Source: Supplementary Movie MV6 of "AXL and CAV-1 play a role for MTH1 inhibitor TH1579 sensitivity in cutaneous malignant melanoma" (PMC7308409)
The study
The authors work with human cutaneous melanoma cell lines and test what happens when MTH1, an enzyme that removes oxidised nucleotides, is inhibited with the drug TH1579 or silenced with a doxycycline-inducible shRNA.

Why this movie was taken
The text cites MV5 and MV6 together for the MTH1 shRNA experiment in A375VR4, a BRAF-inhibitor-resistant subline of A375. The conditions in that experiment were shMTH1 with doxycycline, shMTH1 without doxycycline, and non-targeting shRNA with doxycycline; the caption does not say which one this file shows. The signal is most likely histone H2B-GFP, which labels chromatin, shown in greyscale; brightness differs between cells. Single panel, 113 frames. The printed counter runs from 000 to 1120, about 10 per frame; its unit is not printed but is probably minutes. No scale bar.

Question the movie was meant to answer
Do these cells enter and complete mitosis, how long does each division take, and what do the nuclei look like afterwards?

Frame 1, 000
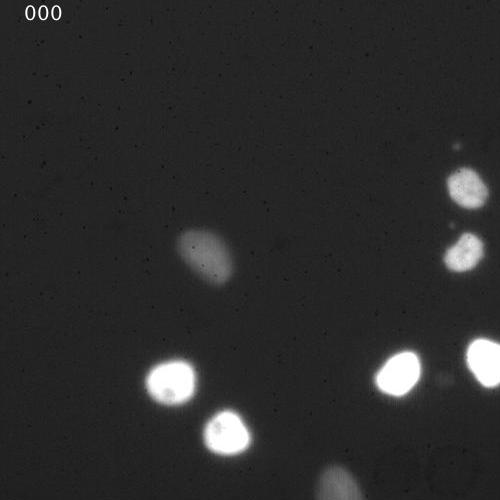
These are A375VR4 melanoma cells, a BRAF-inhibitor-resistant line, seen only through their chromatin, which is most likely marked by H2B-GFP. MTH1 normally hydrolyses oxidised nucleotides such as 8-oxo-dGTP so that polymerases do not build them into DNA. In other work, TH1579 has also been reported to disturb microtubules and stall mitosis, so an shRNA helps separate loss of the enzyme from other effects of the drug. A dividing cell should condense its chromosomes, align them on a spindle plate, separate the sisters and rebuild two nuclei; delay, missegregation or slippage would show up in the timing and in the shape of the daughter nuclei. The file does not say whether MTH1 is depleted here.

All eight nuclei in view are in interphase: each is smooth-edged and rounded or oval, with no plate or separating chromosome masses. Dark areas inside the two brightest lower-left nuclei are probably nucleoli, which exclude chromatin, although saturation hides finer texture there. The two smaller nuclei on the right match in size and brightness, so they may be recent sisters. A faint speck near each could be a micronucleus or debris. The large dim nuclei probably express less reporter, so brightness across cells cannot be read as DNA content.

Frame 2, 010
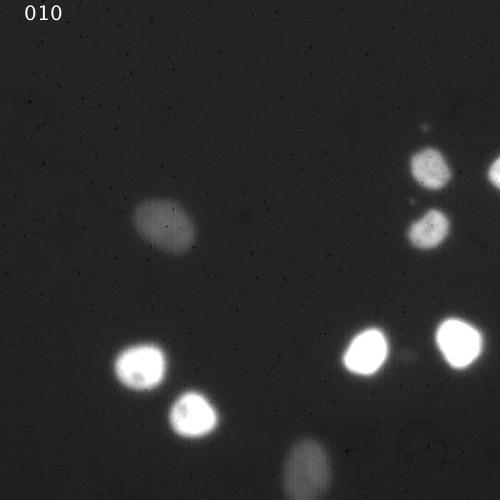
The cells remain in interphase: across about 10 counter units, probably minutes, no nucleus condenses its chromatin into a plate or separates sister masses. An interval this short says nothing yet about whether MTH1 status affects mitotic entry. Nearly all the nuclei are displaced together while keeping their spacing, so the field shifted and this is not migration; the shift also brings a ninth nucleus partly into view at the right.

The large dim nucleus on the left moves somewhat beyond that common shift and looks broader and fainter. Its cell may be moving or flattening, spreading the same labelled chromatin over a wider area, but a focus change could contribute because the other dim nucleus also fades. The possible sister pair stays together, the lower one keeping its shallow indentation. The faint speck near each travels with them, which rules out dirt on the optics but does not distinguish a micronucleus from debris in the dish.

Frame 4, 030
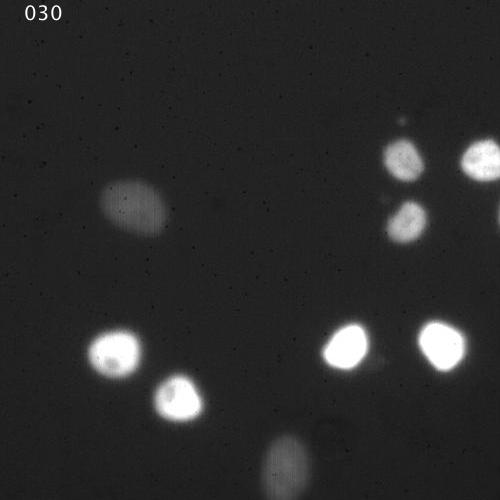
The cells are still in interphase, and none has entered mitosis by clock 030. The ninth nucleus, now mostly in view, has mottled chromatin with darker patches, probably nucleoli, and a smooth outline, all consistent with interphase. Another nucleus is just appearing at the field's right edge.

Individual cell movement now shows on top of the common shift. The two bright lower-left nuclei move slightly apart, and the large dim nucleus beyond them again moves further than most. This is probably slow crawling on the dish, although nuclei can also move within a stationary cell. The possible sisters stay about the same distance apart, which fits a shared origin without proving it.

The lower sister's indentation becomes shallower, probably from slight reshaping or rotation. The speck near it nearly vanishes while the one near its partner persists; a change of focal depth could explain that, so neither can yet be called a micronucleus.

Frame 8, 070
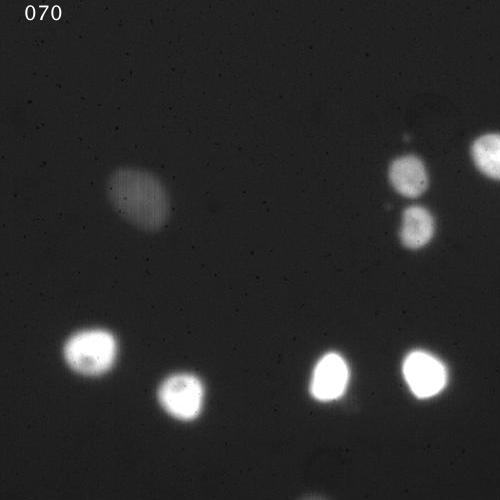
The cells are still in interphase through clock 070, but they are clearly moving independently. The two bright lower-left nuclei draw apart, the possible sisters come closer together, and the two brightest nuclei shift together away from them. Such divergent paths cannot come from a field shift, so this is probably crawling on the dish. The lower large dim nucleus has almost left the field, so that cell's division may be missed.

No nucleus forms a plate or splits. The left of the two brightest nuclei turns and narrows, but saturation hides its chromatin, so early condensation could go unseen there.

The lower possible sister turns its long axis while keeping a flattened or notched flank, which favours rotation over loss of the indentation. Its faint speck reappears, and the upper sister's speck keeps its position relative to the nucleus as both move. The upper speck is thus probably carried by that cell, as a micronucleus or an attached fragment.

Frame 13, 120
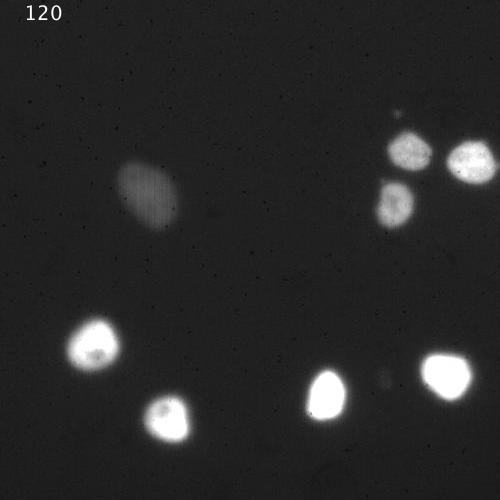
The cells spend another 50 counter units in interphase, with no plate and no separating chromosome masses, while they continue to crawl. The narrowed nucleus of the brightest pair stays a tapered oval, which weakens the idea that it was starting to condense: in other human cells, prophase usually gives way to a plate well within this time if the unit is minutes. Saturation still hides its chromatin. Its partner moves away and turns or reshapes, so the two are not travelling as a unit.

The possible sisters advance together, separating slightly as the neighbour from the right closes in on the upper one; its mottled, smooth-edged nucleus is also interphase.

The upper sister's speck follows at nearly constant distance, but clear of the nucleus. The lower sister's speck swings round and ends almost against its edge. Both are therefore probably carried by the cells, as micronuclei or attached debris. The lower large dim nucleus has left the view.

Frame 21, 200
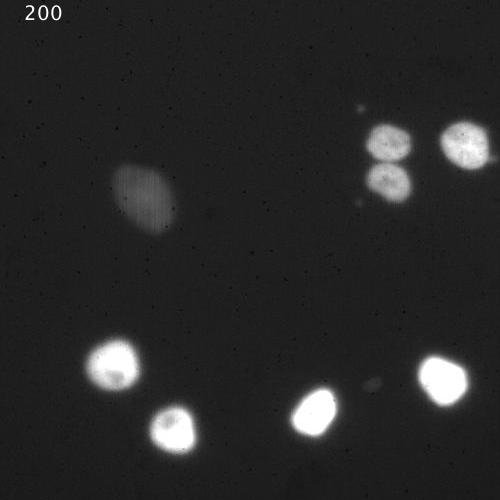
The cells stay in interphase through clock 200. The two lower-left nuclei keep their dark patches, and if these are nucleoli, this argues against prophase, when nucleoli normally disassemble. With so few cells and a typical cycle of about a day, no division in 200 units, if minutes, is unremarkable and says little about MTH1.

The main change is in the possible sisters: the lower nucleus turns and moves up until the two lie almost edge to edge, while both travel away from the right-hand neighbour. They could be adjacent daughter cells or two nuclei in one cell after failed cytokinesis; without a membrane marker the frames cannot tell. The lower speck swings around and ends clear of its nucleus, so it is not a bud fixed to the envelope, though it could still be a micronucleus. The neighbour also has a small body at its edge.

The lower-left pair, which had been separating, now converges, consistent with wandering movement.

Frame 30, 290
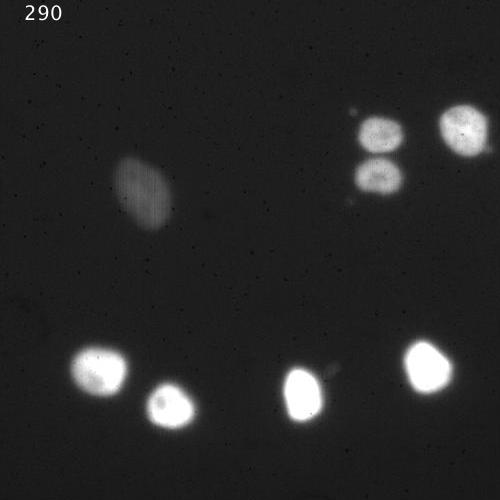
The cells remain in interphase through clock 290; no nucleus condenses into a plate or splits, so mitotic duration still cannot be measured. In the right-hand cell of the lower-left pair, the dark patch becomes a compact, rounded spot, strengthening its reading as a nucleolus and arguing against prophase there.

The left nucleus of the brightest pair changes most: between about 240 and 260 it swings upright and lengthens, then holds that shape. This probably reflects nuclear rotation or a turn in the crawling cell, since a metaphase plate should be a narrower bar, although saturation hides its chromatin. A faint body between the brightest cells drifts close to this nucleus; it could be debris or a weakly labelled fragment, and no nucleus visibly sheds it.

The possible sisters separate slightly around 260, then draw back together. That looseness shows they are not rigidly joined but still fits either two daughters or one binucleate cell. Their specks stay nearby, and the neighbour's small body remains at its nuclear edge, consistent with a micronucleus or bleb.

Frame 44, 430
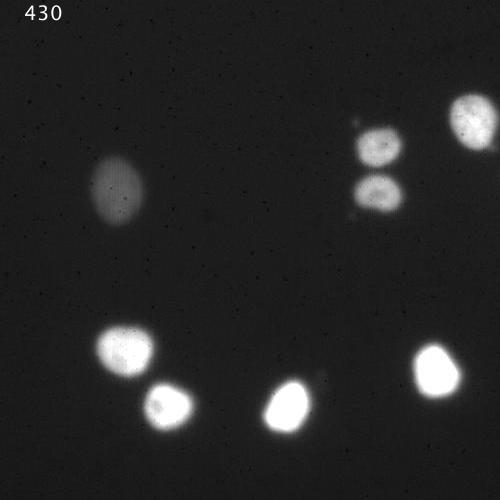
The cells remain in interphase through clock 430. No nucleus forms a plate or divides, so there is still no mitosis to time. If the counter is in minutes, this is about seven hours, when perhaps two divisions might be expected among eight cycling cells; seeing none is compatible with chance as well as slow cycling.

The left cell of the lower-left pair moves most. Its nucleus becomes pear-shaped around 360, shifts toward its partner by 380, then broadens again, probably deformed by cytoskeletal forces as the cell crawls. Its partner keeps its rounded nucleolus-like spot throughout.

The left brightest nucleus tilts by about 340–360 and remains a broad oval, further weakening the metaphase reading. The faint body nearby changes distance from it, favouring debris over an attached fragment.

The possible sisters separate slightly but stay paired without clear enlargement, leaving their relationship unresolved. The neighbour's small body still travels at its nuclear edge.

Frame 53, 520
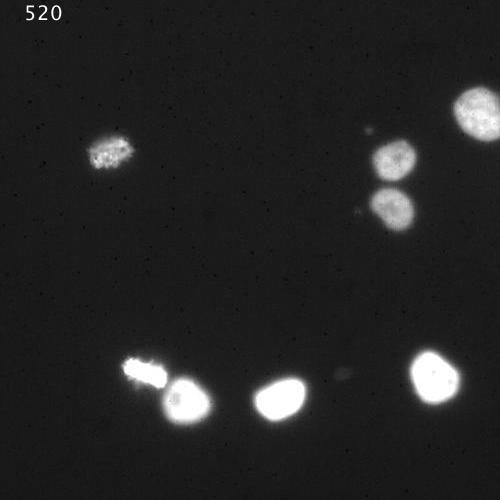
Two cells enter mitosis almost together, giving the movie its first divisions to time. The large dim nucleus shrinks and turns granular by 490, then becomes separate bright clumps by 500: prophase condensation, then prometaphase once the envelope has probably broken down. Compaction concentrates its labelled histone, so the brightening need not mean more reporter. By 520 it is a broad, ragged mass, either still congressing or a plate seen obliquely.

The left cell of the lower-left pair is still rounded at 490 but a branched, condensed mass by 500. By 520 its chromosomes form a bar, probably a metaphase plate, so its spindle can gather them within about 30 units. That argues against a persistently multipolar spindle; the bristly edges are probably chromosome arms or late-aligning chromosomes. Its dark patch lasts until 490, so such patches rule out mitosis at that moment, but not shortly afterwards.

Neither cell has reached anaphase. All the others, including the possible sisters, remain in interphase.

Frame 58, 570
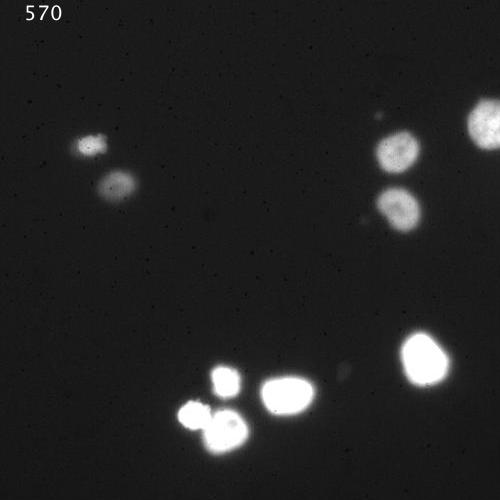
Both mitotic cells now separate their chromosomes into two sets, so their spindles satisfied the checkpoint without prolonged arrest. The lower-left cell goes from plate to anaphase between 520 and 530, chromosome arms trailing behind the poleward-moving masses, about 30 units after visible condensation. The originally large dim nucleus takes about 50 units from separate chromosome clumps at 500, or 60 from its granular prophase at 490: its chromosomes form a granular disc at 530–540, then two thin parallel bars by 550. The disc was probably a metaphase plate seen face-on, with the spindle turning before or during anaphase, although unfinished congression is possible.

By 570 the daughter chromatin is broadening into lobed or oval masses, probably decondensing in telophase as envelopes reform. The dim cell's daughters look unequal, but the fainter one is blurred, so focus may explain this better than unequal segregation. No bridge or lagging chromosome is visible, though saturation and the neighbouring nucleus could hide one in the lower pair. If the units are minutes, these timings are unremarkable for human cells, but they do not identify the condition. Cytokinesis cannot be judged from chromatin.

The interphase cell pressed against the lower-left daughters shifts its nucleolus-like spot from the upper left to the upper right of its nucleus, so that nucleus has probably rotated.

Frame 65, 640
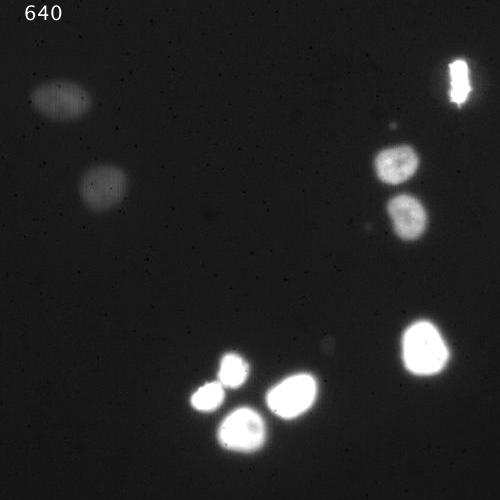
A third cell enters mitosis: the mottled cell at the right edge, probably the possible sisters' neighbour. Its nucleus is still rounded at 600, but by 610 its chromosomes are scattered bright clumps, so prophase is already over. They gather into a ragged mass with small outlying pieces by 620 and a compact bar by 630–640, most likely a metaphase plate seen edge-on. Its spindle therefore gathers the chromosomes within about 20–30 units, much as in the lower-left cell. The outlying pieces were probably late-congressing chromosomes; small projections remain at the plate's lower end. Anaphase has not begun.

The dim cell's daughters decondense into smooth, widely spaced ovals that expand and fade as the labelled chromatin spreads. They are now similar in size and brightness, so their earlier inequality was probably focus or decondensation timing.

The lower-left daughters stay compact. One elongates beside the interphase neighbour at 580–600, then frees itself by 620 and comes to touch its sister. This fits respreading after division, but could also follow failed cytokinesis. No obvious micronucleus appears near either pair, although saturation limits that in the brighter one.

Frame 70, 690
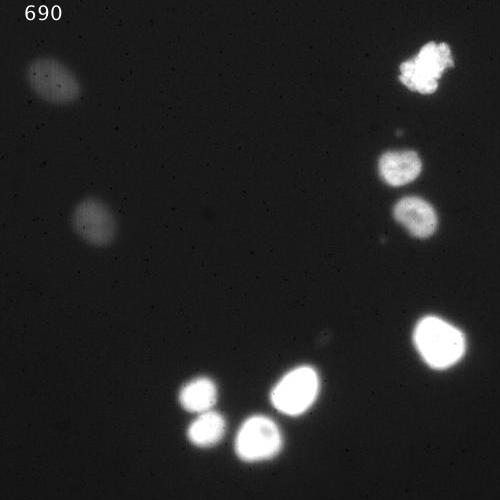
The third dividing cell completes chromosome separation. Its plate, edge-on at 640, appears as a granular disc at 650, probably because the spindle tipped, which supports the same face-on reading for the first dim cell. By 660 the chromosomes form two parallel bars of nearly equal size, about 50 units after condensed chromosomes first showed at 610, with no obvious bridge or lagging chromosome. The checkpoint was thus satisfied without long arrest, as in the other two divisions.

The sister masses then approach each other by 680 and overlap as one lobed mass at 690. The daughters may be tilting so that one lies above the other, or being drawn together as cytokinesis falters; chromatin alone cannot yet decide. In the companion movie MV5, sister masses also draw together until they touch or overlap within about 40 units of anaphase and still form two round nuclei, so the approach need not mean failure. The lobes probably mark telophase decondensation.

The dim cell's daughters move much further apart, strongly suggesting completed cytokinesis. The lower-left daughters become rounder and slightly larger, fitting continued nuclear rebuilding, but remain nearly touching, so two cells or one binucleate cell is still possible. The remaining nuclei stay in interphase.

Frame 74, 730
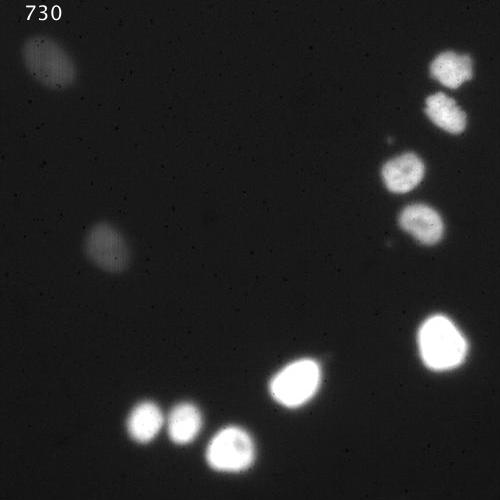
The third dividing cell resolves its daughter chromatin into two separate nuclei, so the merged mass at 690 was mostly overlap in projection, not fusion of the two sets. A dividing line shows at 700, and by 710 the daughters lie apart. They then broaden and dim as chromatin decondenses, while keeping knobbly edges and a granular texture, probably because the rebuilt envelopes still follow the contours of the chromosome clusters. The two look similar in size, with no bridge between them and no clear micronucleus. Their closeness still leaves cytokinesis unproven.

The lower-left daughters swing about a quarter turn around each other, and a narrow gap opens by 730. Turning as a pair fits one binucleate cell, or two daughters still tethered by a midbody; the gap leans only slightly toward two cells. The dim cell's daughters crawl still further apart, strengthening the case for completed division there. The other nuclei, including the possible sisters, stay in interphase.

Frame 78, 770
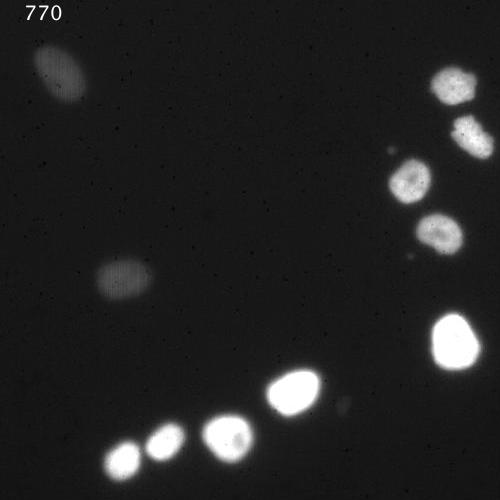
The cells are now mainly in post-mitotic recovery, and no further nucleus enters mitosis. The third division's daughters move apart as the lower one shifts outward and a clear gap opens, which favours two separate cells, although the cell boundaries are unlabelled. Their chromatin is granular and partly decondensed, but the lower nucleus keeps a scalloped edge about 110 units after its chromosomes separated. The first dim cell's daughters were already smooth by about 90. The envelope may still be rounding up, or this nucleus may have re-formed lobed; neither shows that MTH1 is depleted.

The lower-left daughters draw apart until about 750–760, then close slightly as the nucleus nearer the interphase neighbour narrows and tilts. Their nuclei remain distinct, but this back-and-forth still fits a midbody tether or one binucleate cell.

The lower dim daughter swings its long axis by 750 and then holds it, probably as its cell turns while crawling. The possible sisters loosen a little, and their specks stay nearby.

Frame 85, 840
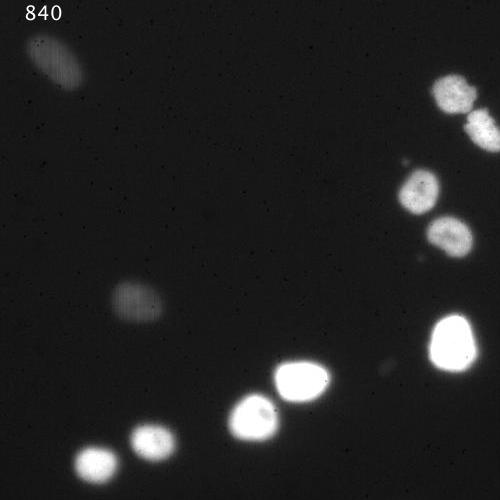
The cells stay in post-mitotic recovery or interphase, with no new mitosis. The lower-left daughters separate further, and their gap widens clearly as both become broader, smoother ovals. This now favours two cells over one binucleate cell, although a membrane marker would be needed to prove it. Darker internal patches appear in the inner daughter by about 820, probably re-forming nucleoli as its chromatin decondenses.

The third division's daughters draw back together until they almost touch, so their earlier gap is weaker evidence of completed cytokinesis than I suggested. Both keep notched, granular outlines about 180 units after chromosome separation, making lasting lobulation more likely than a brief delay in rounding. Lobed nuclei can follow imperfect segregation, but no lagging chromosome was seen, and this does not identify the condition.

The lower-left interphase cell crawls up to the left brightest cell. Its nucleolus-like spot shifts from the lower to the upper side of its nucleus by 840, which suggests nuclear rotation. The faint body drifts further from the left brightest nucleus, favouring debris.

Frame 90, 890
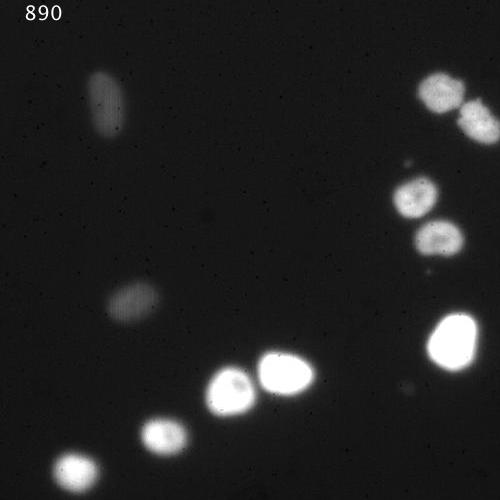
The cells remain in post-mitotic recovery or interphase, and none condenses its chromatin for another mitosis. The lower-left daughters move steadily apart, opening a gap about as wide as a nucleus. This strengthens the case for completed cytokinesis and makes one binucleate cell unlikely, although a thin midbody tether would be invisible.

The upper dim daughter reverses course: its nucleus turns nearly upright and travels back toward its distant sister, as expected for free crawling. The lower daughter's long axis also turns, without much displacement.

The third division's daughters remain almost touching. The upper nucleus keeps a small step on one flank and the lower one stays notched about 230 units after chromosome separation. With no clear rounding in either, the irregular outline is probably set when the nuclei re-formed, although slow reshaping remains possible.

The lower-left interphase cell and the left brightest cell shift together, probably by crawling. The former keeps its nucleolus-like spot on the same side, so its apparent nuclear rotation has paused.

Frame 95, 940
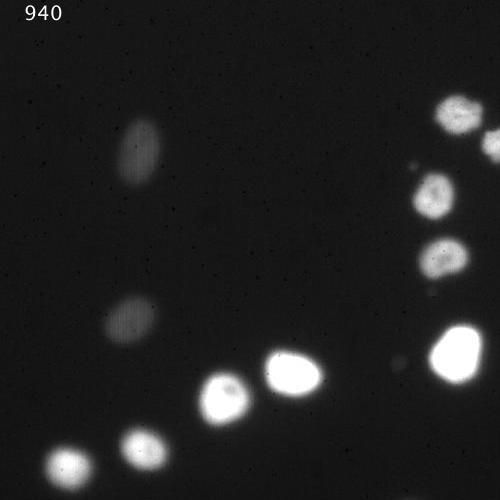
The cells remain in interphase or post-mitotic recovery, and none enters mitosis. The possible sisters move apart, opening a clear gap as the lower nucleus travels away. Its faint speck goes with it, while the upper speck stays near the upper nucleus. Each nucleus keeping its own speck favours two separate cells over one binucleate cell, though nuclei can also shift within shared cytoplasm.

The third division's daughters drift together toward the field edge, and the lower one is now mostly cut off. The upper nucleus keeps its notched, knobbly outline about 280 units after chromosome separation, so lasting, mild lobulation is likely in both daughters. This still does not reveal MTH1 status: in the companion movie MV5, whose condition is also unstated, deeply notched nuclei are common and still divide.

The upper dim daughter keeps crawling toward its sister. The inner lower-left daughter turns back toward its own, narrowing their gap without contact. The lower-left interphase cell and the left brightest cell part after nearly touching, so their pairing was transient.

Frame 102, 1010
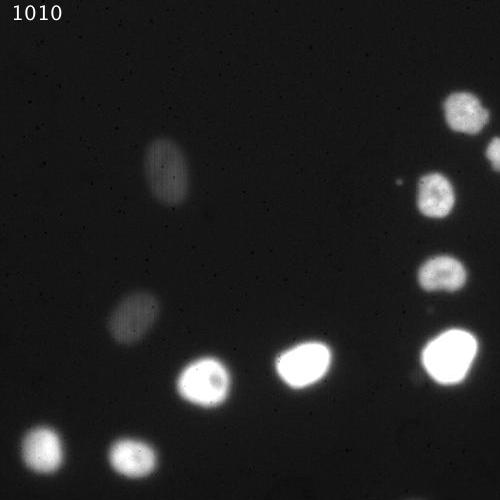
The cells stay in interphase or post-mitotic recovery, with no new plate or separating chromosome masses. Five of the original nuclei still in view have not divided by clock 1010, about 17 hours if the unit is minutes, which is still compatible with a cycle of about a day.

The lower possible sister travels further away with its speck while its partner barely moves, strengthening the case for two separate cells. The upper speck swings around its nucleus at similar distance, as expected if that cell carries it.

The lower third-division daughter briefly comes further into view, around 980–990, and is still scalloped; its sister keeps a knob on one side about 350 units after chromosome separation. Both therefore support lasting lobulation.

The lower-left daughters separate again, reversing their earlier approach. The lower-left interphase cell and left brightest cell crawl apart; the former's nucleolus-like spot moves from the top to the side of its nucleus, so nuclear rotation has probably resumed.

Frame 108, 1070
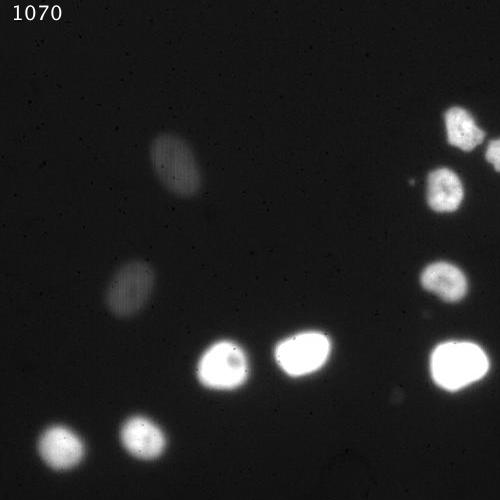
The cells remain in interphase or post-mitotic recovery, with no new plate or separating chromosome masses by clock 1070. The movie therefore still offers three timed divisions, all without prolonged arrest.

The third division's daughters keep irregular nuclei about 410 units after chromosome separation. The upper one, fairly broad until 1060, looks narrower and angular at 1070, with its knob still present. A turn of an uneven nucleus or cytoskeletal squeezing could explain this, and one frame is not enough to call condensation. The lower one, still cut off by the field edge, stays scalloped. Lasting lobulation remains likely, though its cause is unknown.

The lower dim daughter now travels toward its sister, narrowing their gap. The lower-left interphase cell again approaches the left brightest cell; its nucleolus-like spot stays on nearly the same side, so nuclear rotation has largely paused. The possible sisters separate a little more, and the lower one's notch turns with its nucleus, again favouring independent cells.

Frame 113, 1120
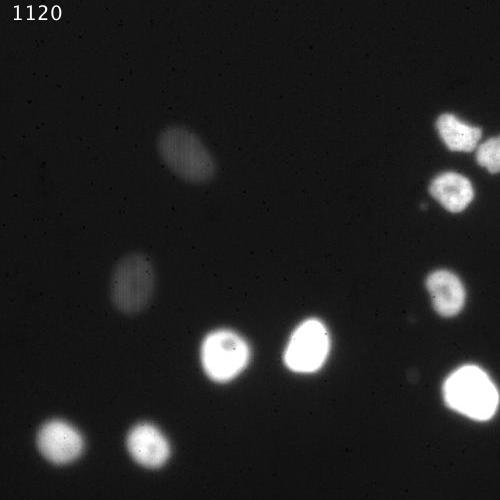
The cells finish the movie in interphase or post-mitotic recovery, with no new mitosis. The third division's upper daughter does not condense into a plate after its change at 1070. From about 1100 its mottled nucleus becomes bent, with one concave side, so reshaping or rotation is the better reading. Its sister comes further into view, rounder than before but still uneven. Lasting irregularity therefore remains likely, mainly for the upper daughter, about 460 units after chromosome separation.

The lower possible sister's notch and speck swing round in the same direction, suggesting that its nucleus and surrounding cytoplasm turn together. The lower-left interphase cell's nucleolus-like spot shifts upward, so nuclear rotation has resumed. The dim daughters stop approaching.

Overall, three cells enter mitosis and separate their chromosomes within about 30–50 units of visible condensation. Two daughter pairs become smooth and one stays irregular; five other nuclei still in view never divide. This small sample shows no prolonged arrest, but cannot identify the shRNA condition or show what MTH1 loss does.

